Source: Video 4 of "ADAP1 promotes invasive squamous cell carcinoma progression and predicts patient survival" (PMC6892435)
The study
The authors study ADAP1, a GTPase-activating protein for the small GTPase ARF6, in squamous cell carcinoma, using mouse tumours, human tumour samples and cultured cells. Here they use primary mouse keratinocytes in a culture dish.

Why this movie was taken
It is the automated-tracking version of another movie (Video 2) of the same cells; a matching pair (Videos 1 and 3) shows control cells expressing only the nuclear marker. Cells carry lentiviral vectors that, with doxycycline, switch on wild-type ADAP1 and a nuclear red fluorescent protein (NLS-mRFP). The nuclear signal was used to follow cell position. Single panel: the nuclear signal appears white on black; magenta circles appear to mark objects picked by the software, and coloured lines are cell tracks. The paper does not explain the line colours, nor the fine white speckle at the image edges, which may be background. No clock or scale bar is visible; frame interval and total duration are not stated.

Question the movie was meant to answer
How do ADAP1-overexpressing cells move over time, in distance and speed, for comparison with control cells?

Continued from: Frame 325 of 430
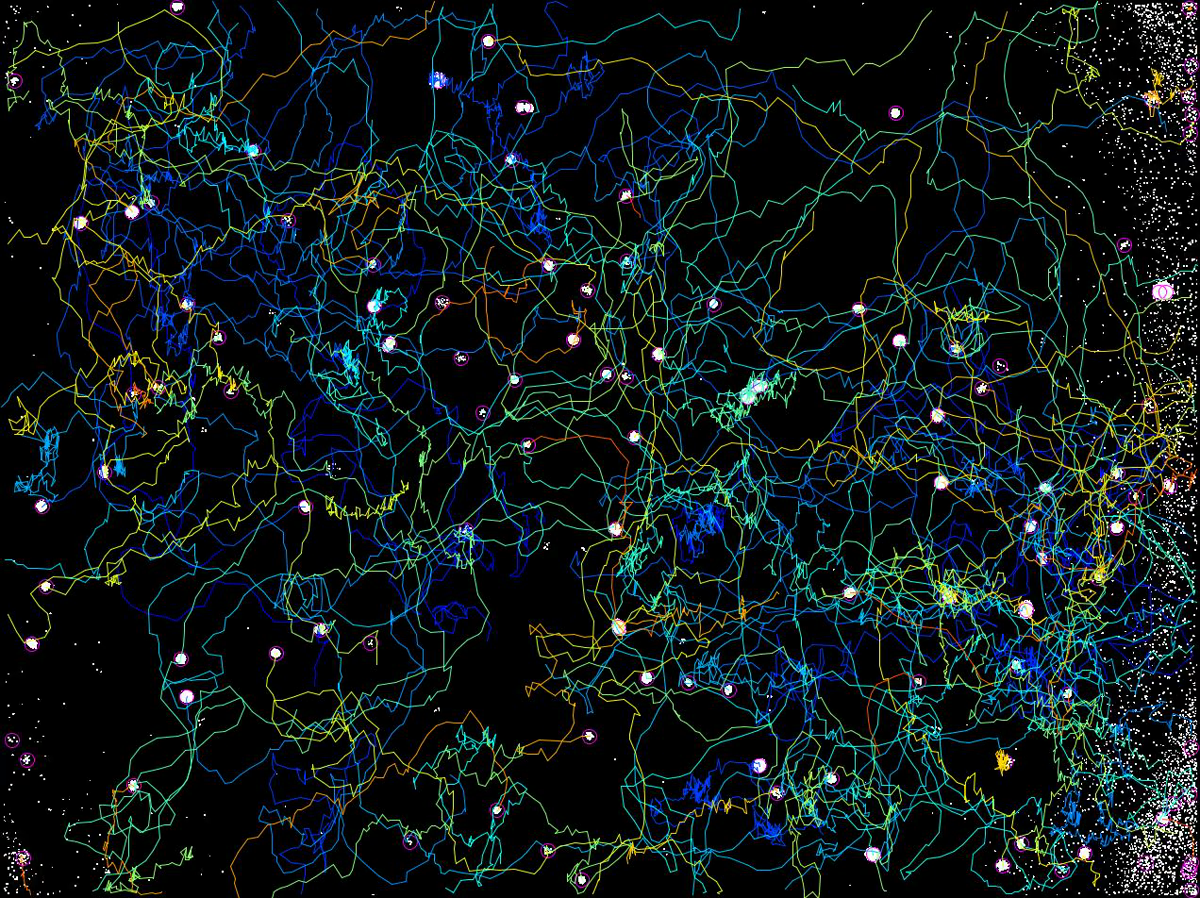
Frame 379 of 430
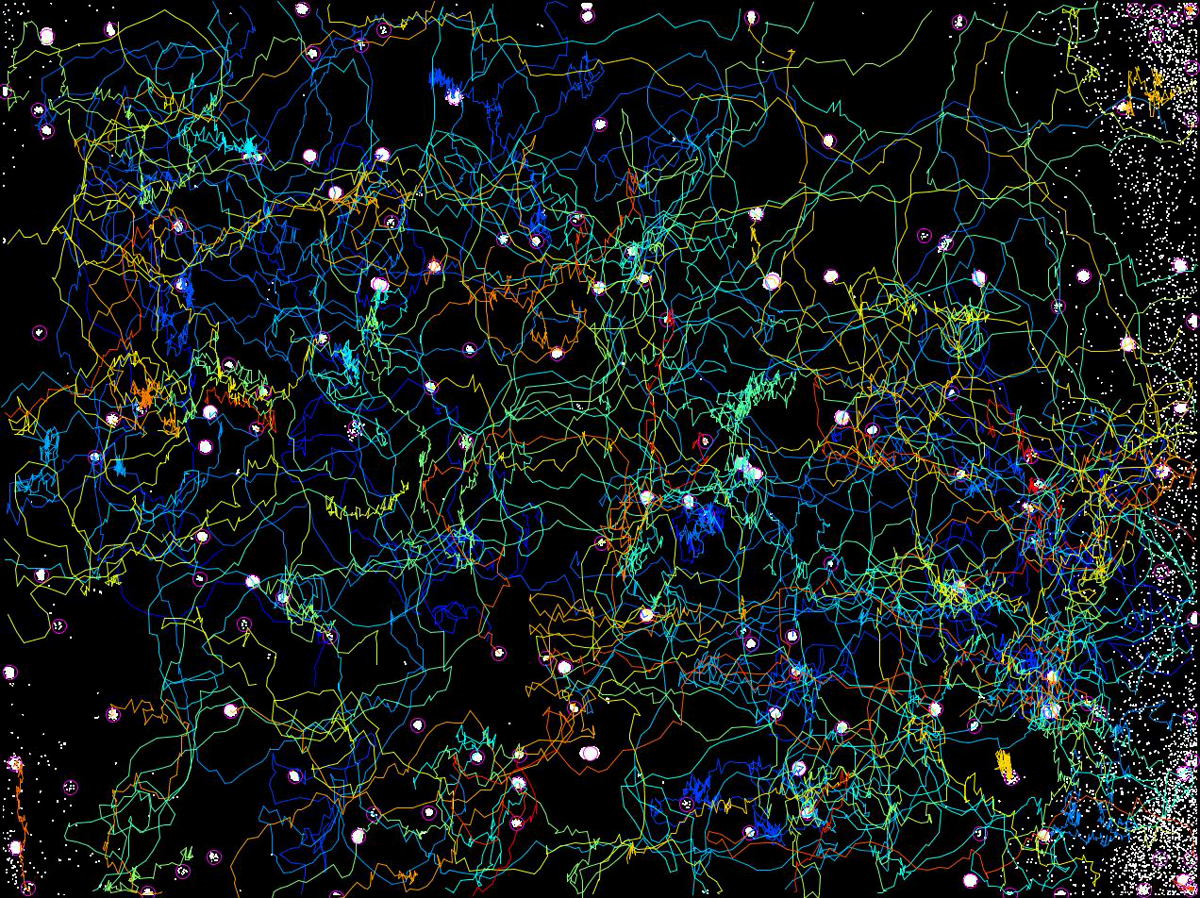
The keratinocytes keep switching between dwelling and running late in the recording. The binucleate cell hovers until about frame 334, then runs roughly five nuclear diameters downward, mostly between frames 343 and 361, and stalls, undoing part of its earlier upward travel. In the phase-contrast view its vacuole-like compartment, now about 80 µm wide, moves down with the nuclei, so this is travel of the whole cell. A cell distended by such a compartment can evidently still polarise. Its nuclei line up along the direction of travel during the run and lie obliquely at the lower rim of the compartment once it pauses.

To the left of it, a weakly marked cell rounds up by frame 346 and divides at about 350–352. One daughter runs some seven diameters upward by frame 370, then halts; the other runs downward and then hooks back up. Sisters leaving in opposite directions argue against a shared external cue and show polarity rebuilt within minutes of division.

The upper-middle cell shifts only about a diameter or two. The broad, flat cell in the lower right creeps slightly downward, so it is weakly motile and not anchored; jitter in its dim nucleus still exaggerates its path.

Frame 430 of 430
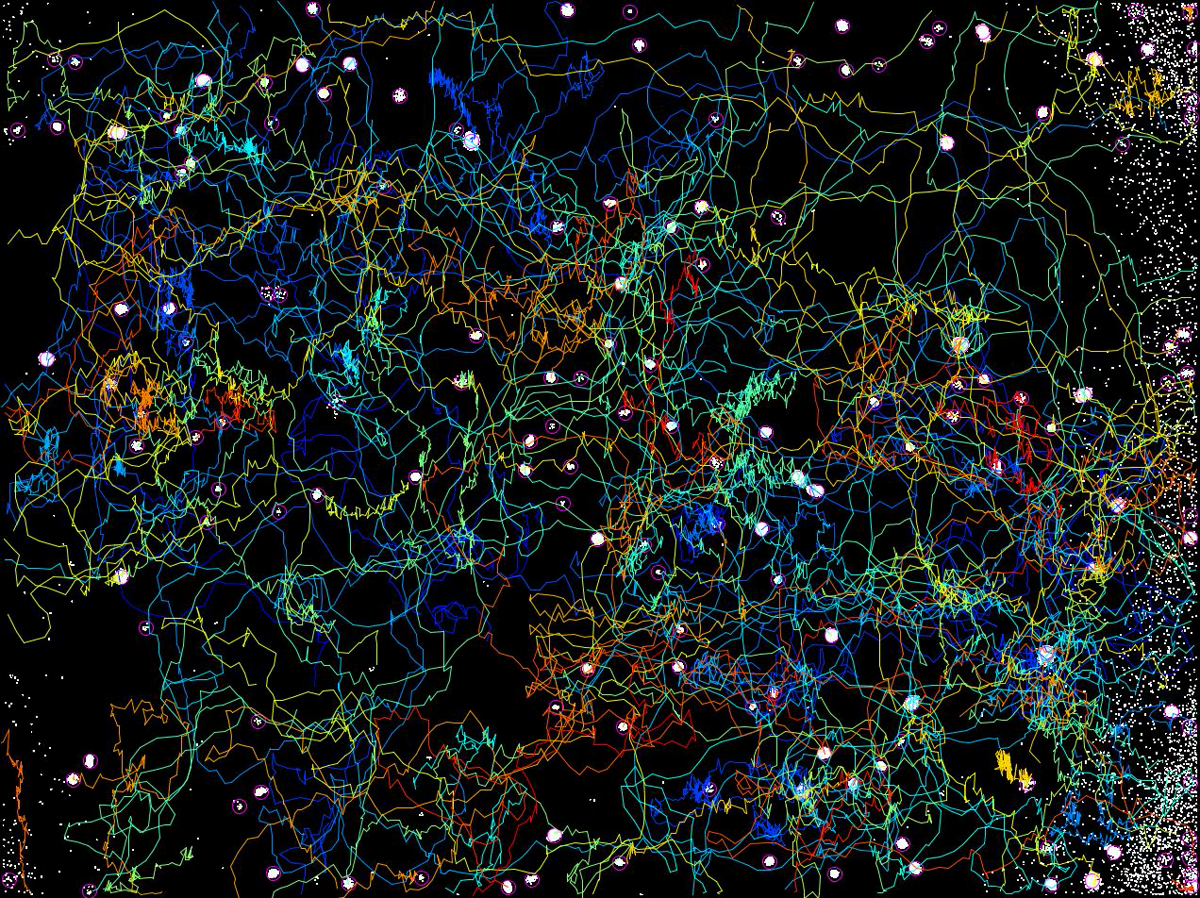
The keratinocytes remain motile to the last frame, so sustained ADAP1 induction, if present in these cells, has not exhausted their ability to polarise. Brightly marked cells still move a median of about 65–70 µm in an hour, much as at the start, against about 20 µm in the control field. Nearly still hours now make up about three in ten when dim cells are included, because broad, flat, weakly marked cells and uncertain detections weigh more. A bright nucleus to the upper right of the binucleate cell shows one full turn: its cell runs about ten nuclear diameters up and rightward until frame 405, slows through 421, then heads back down faster. In the phase-contrast view the cell spreads with no dominant front during the slowdown, then forms a new one on the opposite side and trails a thin tail behind it.

The binucleate cell drifts steadily rightward by about four diameters together with its vacuole-like compartment, now near 90 µm wide; its two nuclei are pressed along the rim, so their spacing reflects crowding and not separating cells. The upper-middle cell creeps downward about three diameters, ending another pause, while the flat lower-right cell advances only one or two.

This field therefore shows persistent, heterogeneous wandering that is faster than in the control field; ARF6's role remains untested here.

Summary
Keratinocytes crawl by extending actin-rich fronts, gripping through integrins and releasing the rear. In other cells, ARF6 cycling supports integrin recycling and actin remodelling, and ADAP1 switches ARF6 off [PMC6134004]. Only nuclei are visible here; cell bodies come from the paired phase-contrast movie (Video 2), whose clock gives 5 minutes per frame, almost 36 hours in all.

At frame 1 the labelled cells were mostly sparse. By frame 55 they were migrating on separate courses, some persistently and others in loops. Individual cells then alternated between running and dwelling. The upper-middle cell jostled at frame 109, later crept upward, paused and restarted between frames 226 and 244. A binucleate cell stayed put until about frame 127, ran upward around frames 127–145 and 181–199, then downward around 343–361, while a vacuole-like compartment grew in it from about 20 µm (frame 217) to 90 µm (frame 430). Cells near the right edge gathered around frame 91 and dispersed by about 163. Cells rounded and divided at about frames 153, 178 and 351, and labelled nuclei became more numerous. Movement continued to frame 430 with no shared heading, so polarity was repeatedly rebuilt cell by cell.

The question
Cells given the ADAP1 vector remain motile throughout, with very uneven travel. The best-marked cells move a median of about 70 µm in an hour, against about 20 µm in the control field (Video 3), and they keep that pace from start to end. Nearly still hours (under 14 µm net) are about one in fifteen early on, against roughly three in ten in controls. A fast cell covered about 175 µm in 45 minutes (before frame 217). In this pair of movies, then, ADAP1-overexpressing cells move farther and faster and pause less. The size of the difference is approximate: it depends on how nuclei are linked, on late starts, crossings and circled speckle. It rests on one field per condition, and it does not show that ARF6 is the route.

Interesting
1. Single cells switch reversibly between running and dwelling (upper-middle and binucleate cells), and the control field has many more still hours. ADAP1 might shorten pauses as well as raise running speed, perhaps by speeding adhesion turnover. Switching and the difference between fields are clear; the mechanism is unknown. Compare pause and run durations in replicate fields with GAP-dead ADAP1, while imaging actin and an active-ARF6 reporter.

2. A binucleate cell keeps running while a vacuole-like compartment swells inside it and pushes its nuclei round the rim, so nuclear tracks can record internal displacement. Failed cytokinesis or cell fusion could give two nuclei; fused endosomes or fluid uptake could give the compartment. Similar giant and vacuolated cells occur in the controls (Video 1), so ADAP1 need not be the cause. Membrane, endosome and fluid-phase markers would decide.

3. Cells meet briefly, often part, and form no lasting compact colony among labelled nuclei; sister cells also run apart after division (frames 153 and 351). This could reflect weak cadherin adhesion, contact repulsion or low-calcium medium, if used. I am moderately sure of the brief contacts. Film membranes and cadherin at low and high calcium, with and without ADAP1.

